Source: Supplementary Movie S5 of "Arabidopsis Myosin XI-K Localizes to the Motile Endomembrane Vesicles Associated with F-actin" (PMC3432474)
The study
The authors tag the plant motor protein myosin XI-K with yellow fluorescent protein and examine where it is found inside living Arabidopsis leaf and root cells, and what it may carry. Root hairs are single-cell outgrowths of the root surface that elongate at the tip while growing.

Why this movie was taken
It shows one mature root hair, as the counterpart to a movie of a growing root hair (Movie S4). The plant is an xi-k xi-1 xi-2 triple knockout transformed with a genomic XI-K:YFP construct under its native regulatory elements (line called 3KOR). The only colour, shown as green, is XI-K:YFP fluorescence; there is no second marker. Single panel, confocal laser scanning microscope (Zeiss LSM 510, 63x 1.4 NA objective), plants grown on vertical plates. The file has 20 frames of 458 x 144 pixels. Frame interval, total duration and scale are not given, and no clock or scale bar is visible in the frames supplied.

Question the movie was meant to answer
How is XI-K:YFP distributed in a mature root hair, and does the labelled material move, and if so how?

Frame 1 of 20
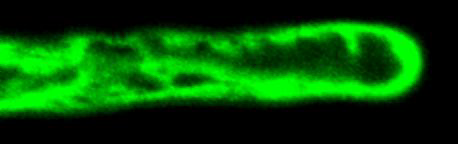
This mature root hair has the layout of a cell that has stopped growing: a large vacuole reaches almost to the tip and presses the cytoplasm into a layer along the flanks and around the dome. Myosin XI-K:YFP fills that layer and is nearly absent from the vacuolar lumen, so the motor also outlines the cytoplasm. The apical layer is somewhat thicker than parts of the flanks, but there is no deep cytoplasmic plug like the one known from growing hairs, where secretory vesicles gather at the tip. Toward the base, labelled strands and sheets divide the vacuole into several dark profiles, and near the tip a short cytoplasmic finger projects into it, perhaps a transvacuolar strand cut by the optical section. A thick labelled mass lies on one flank; saturated signal there could hide individual vesicles.

From other work, class XI myosins walk along actin bundles toward their barbed ends, hauling endomembrane cargo and driving cytoplasmic streaming. Because this XI-K replaces the missing gene in a triple mutant, the tagged protein should be the hair's only XI-K. The test is whether labelled material still travels along flanks and strands once growth has ended; one frame cannot show this.

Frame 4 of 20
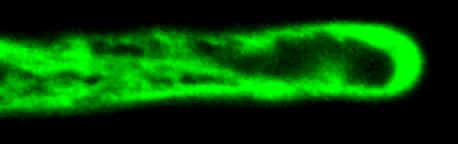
The cytoplasm of this non-growing hair is being redistributed while the cell itself stays put: the dome keeps its outline and position, but the layer rich in XI-K:YFP inside it changes shape from frame to frame. The cytoplasmic finger near the tip shortens, then is absorbed into a thickening shoulder, so by now the dome and adjoining flank carry a deeper, smoother layer and the vacuole has been pushed back. On the opposite flank a bulge seems to shift tipward and now projects into the vacuole. Farther back, the vacuolar profiles narrow or change shape, but the main partitions persist.

Material probably arrives along one flank, rounds the dome and returns along the other, as streaming does in other mature root hairs. Saturation hides any discrete cargo, though, and strands crossing the optical plane could mimic part of this. The thicker tip layer looks like a temporary accumulation, not renewed growth. XI-K is suitably placed to drive it, but its presence alone does not prove that.

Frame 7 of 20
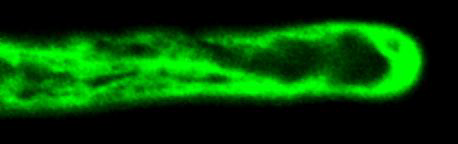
The cytoplasm keeps flowing through the tip while the hair's outline stays fixed, so transport here is separate from growth. The XI-K:YFP-rich shoulder thins at its rear as its bulk moves into the dome; the vacuole refills the space it leaves, and the apical layer becomes a lopsided cap. On the opposite flank the bulge sinks back, while the front of the thick mass behind it advances tipward over successive frames. Both flanks therefore show tipward displacement, which weakens my earlier suggestion of a simple loop, up one side and back down the other; any return may run through strands or layers outside this optical section.

A small body that excludes XI-K:YFP emerges in the cap and then barely moves, perhaps a vacuolar pocket or an unlabelled organelle. Farther back, the partition joining the flank thickens and neighbouring vacuole profiles stretch lengthwise, as expected if cytoplasm is drawn along actin bundles. Labelled cytoplasm clearly moves, but individual motors or cargo cannot be followed.

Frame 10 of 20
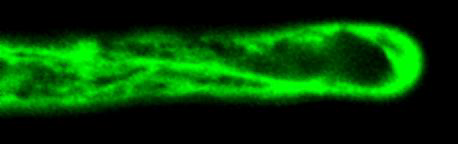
The hair now drains cytoplasm from its apical cap and reshapes the strand feeding the flank, while its outline still does not extend. This supports the earlier reading of the cap as a temporary accumulation: the vacuole pushes forward and XI-K:YFP-rich cytoplasm thins, most abruptly at the cap's inner corner. Its exit route is not visible.

Farther back, the partition becomes a narrower, straighter strand. The vacuolar cleft between it and the flank lengthens, so their junction shifts tipward. The flank's thick mass loses its rear portion while its front, advancing earlier, nearly stalls. Cytoplasm probably slides along an actin bundle within the strand, but a membrane sheet unzipping from the flank or leaving the optical plane could look similar.

The XI-K-poor body in the cap stretches along the dome without travelling far, favouring a deformable vacuolar pocket over a rigid organelle. Near the base, a labelled clump at a strand junction compacts in place, so movement is uneven along the hair.

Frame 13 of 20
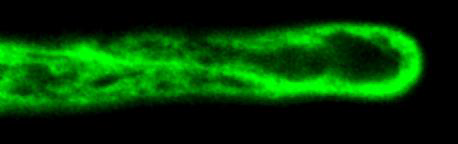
The apical cap keeps draining, and its exit route now becomes visible. XI-K:YFP-rich cytoplasm thins across the dome while the layer just behind it, on the flank carrying the thick mass, deepens until the two nearly join. This revives, near the tip, the around-the-dome route I had doubted. The same flank carried tipward movement earlier, so flow there may reverse or run both ways in neighbouring bundles.

The XI-K-poor body resolves into two pockets, separated from the main vacuole by a thin labelled septum. The septum fades and the pocket nearer the apex opens into the vacuole, strengthening the vacuolar interpretation. This could be membrane fusion, or a fold flattening or leaving the optical section.

Farther back, the clump at the strand junction draws out into a tipward taper, as if its material were being pulled onto the strand, probably along actin. The strand first narrows, then loses definition midway, so it may be splitting or shifting out of focus. The hair still does not elongate.

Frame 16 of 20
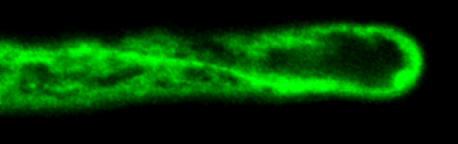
The strand now works as a clear route toward the tip: XI-K:YFP-rich material extends from the basal clump along it, and the front of this segment advances tipward over successive frames. The clump itself does not travel away; once the hair's overall fading is allowed for, it stays about as strongly labelled while the strand ahead of it fills. It therefore behaves more like a junction that is resupplied from behind than like a single parcel of cargo. The vacuolar profile beside it barely moves, so this is local transport and not drift of the whole hair. Midway, the strand sharpens into a thin, continuous line reaching the flank's thick mass, so its earlier loss of definition was probably a focus shift, not splitting. That straight path suits an underlying actin bundle, although actin is unlabelled and the motors could be pulling cargo or riding in streaming cytoplasm.

At the tip, the flank layer that had deepened now thins, and labelled material is left concentrated at the adjoining corner of the dome. Some of it may be returning to the dome, or passing on to the thick mass, whose front has crept closer. Across the rest of the dome the layer thins, and the remaining pocket opens broadly into the vacuole.

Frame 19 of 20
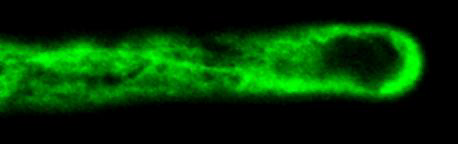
The flow around the dome now runs the opposite way from the early frames. XI-K:YFP-rich cytoplasm gathered at the dome's corner, on the thick-mass flank, spreads around the apex toward the opposite flank over successive frames and ends as a smooth crescent. This favours return to the dome over exit, the two options I left open last time. The dome is only slightly replenished: its layer deepens a little but stays little more than half as deep as the earlier cap. The hair still does not lengthen, so this is cytoplasm changing place along the dome, not renewed growth. A reversal could mean that neighbouring actin bundles of opposite polarity take turns carrying most of the flow, but actin is not labelled here.

Behind the tip, labelled cytoplasm on that opposite flank shifts tipward and extends inward until it appears to bridge the two flanks, closing the vacuole into a rounder profile. A sheet of cytoplasm may be sliding into the optical section here.

The strand loses its join to the thick mass, then reappears thinner and straighter, while the mass frays at its rear. Cytoplasmic tracks probably rearrange within a few frames. Labelled material collects again near the base, perhaps renewed supply. XI-K's location fits driving this flow, but the movie cannot separate motor from passenger.

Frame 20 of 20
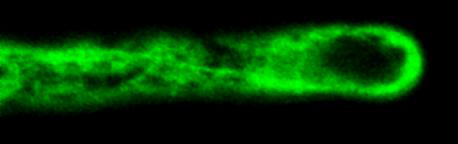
The mature hair keeps passing cytoplasm around its dome to the last frame. The XI-K:YFP-rich crescent gathers on the shoulder opposite the thick mass and begins to trail back along that flank. It thins between the apex and that shoulder, where the vacuole pushes a blunt point into the space vacated, while the apex itself keeps its depth. This continues the direction of the preceding frames, the reverse of the movie's start. At the other corner, the crescent's abrupt edge thins and smooths into a layer continuous with the thick mass, whose rear has shifted slightly tipward. The flank may be supplying the dome, or corner material may be spreading back onto the flank.

The labelled bridge behind the tip fills in further, and the basal accumulation spreads tipward into a longer, ragged band, probably as material moves onto strands.

Overall, XI-K:YFP occupies the flanks, strands and dome without a lasting tip focus, and labelled cytoplasm moves unevenly in a hair that does not elongate. The whole hair has dimmed by about 30% since the first frame, steadily, which looks like photobleaching and not loss of motor from any one place. The movement fits myosin-driven streaming continuing after growth, but the movie tests neither actin nor cargo, and the unknown frame interval rules out speeds.

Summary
This mature root hair keeps redistributing its cytoplasm although its tip does not advance. A large vacuole confines the XI-K:YFP-rich cytoplasm to the flanks, the dome and strands linking the base to the flank. In other plant cells, class XI myosins drive such streaming by hauling endomembranes along actin, while other organelles are partly carried passively by the flow (PMC4591342). The frame interval is unknown, so times are frame numbers.

In frames 1–7, a cytoplasmic finger merged into a shoulder that moved into the dome, building a thick, lopsided cap. From frame 7 the cap drained, visibly onto the thick-mass flank in frames 11–14, and by frame 16 the dome layer was thin again; meanwhile a partition farther back narrowed into a strand. In frames 13–16 material from a persistent basal clump extended along that strand, which reached the flank's thick mass as a thin line. In frames 16–20 material gathered at one corner of the dome spread around the apex in the opposite direction from before, a labelled bridge filled in behind the tip, and the strand thinned and lost continuity. Behind the dome, apparent movement in the strand and along the thick-mass flank was mostly tipward throughout; a matching return stream was not seen in this section.

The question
The movie answers the question partly. XI-K:YFP occupies the peripheral cytoplasm, dome and strands, and is nearly absent from the vacuole (frames 1, 13 and 20). The apical layer thickens temporarily, from about a third to about half of the hair's width (frames 6–7), but keeps no lasting tip focus. In the companion Movie S4, a growing hair of the same line keeps its whole apex filled with label in every frame. Another study also found that YFP-XIK accumulates at growing tips and that this disappears in fully grown hairs (PMC3792037).

The labelled material clearly moves: it accumulates in and drains from the dome (frames 1–16), extends tipward along the strand (frames 13–16) and spreads around the apex (frames 16–20). This looks like streaming with a tipward bias in the visible shank and a changing direction around the dome. Saturation hides detail mainly in early frames, when it covers about an eighth of the hair; it has almost gone by frame 20, yet I still cannot follow single vesicles, so the coarse sampling and single optical plane also limit this. The signal fades by about 30% overall, probably by bleaching, but the changes in layer depth remain after allowing for it. The movie cannot show whether XI-K drives this flow or rides in it.

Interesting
First, the apical cap fills and drains without growth (frames 1, 7 and 16), and later flow around the dome reverses with only slight refilling (frames 16–20). Supply and return may be briefly unbalanced. I am confident of the thickness changes, less so of the cause; timed volumetric imaging with an actin marker, with and without latrunculin B, would test it.

Second, the flank's thick mass persists on the same stretch of flank, its front creeping tipward, while the strand meeting it is remodelled (frames 1–20). It could be a hub where actin bundles converge, or cytoplasm packed around organelles. Its persistence is fairly clear, its identity a guess; actin, ER and nuclear markers would distinguish these, and photobleaching the mass would show whether its XI-K exchanges.

Third, an XI-K-poor pocket appears in the cap (frames 5–7), resolves into two and later opens into the vacuole (frames 13–16). This suggests vacuolar remodelling during streaming, possibly membrane fusion. My confidence is moderate, because a fold could look identical; a tonoplast marker with fast z-stacks would decide.

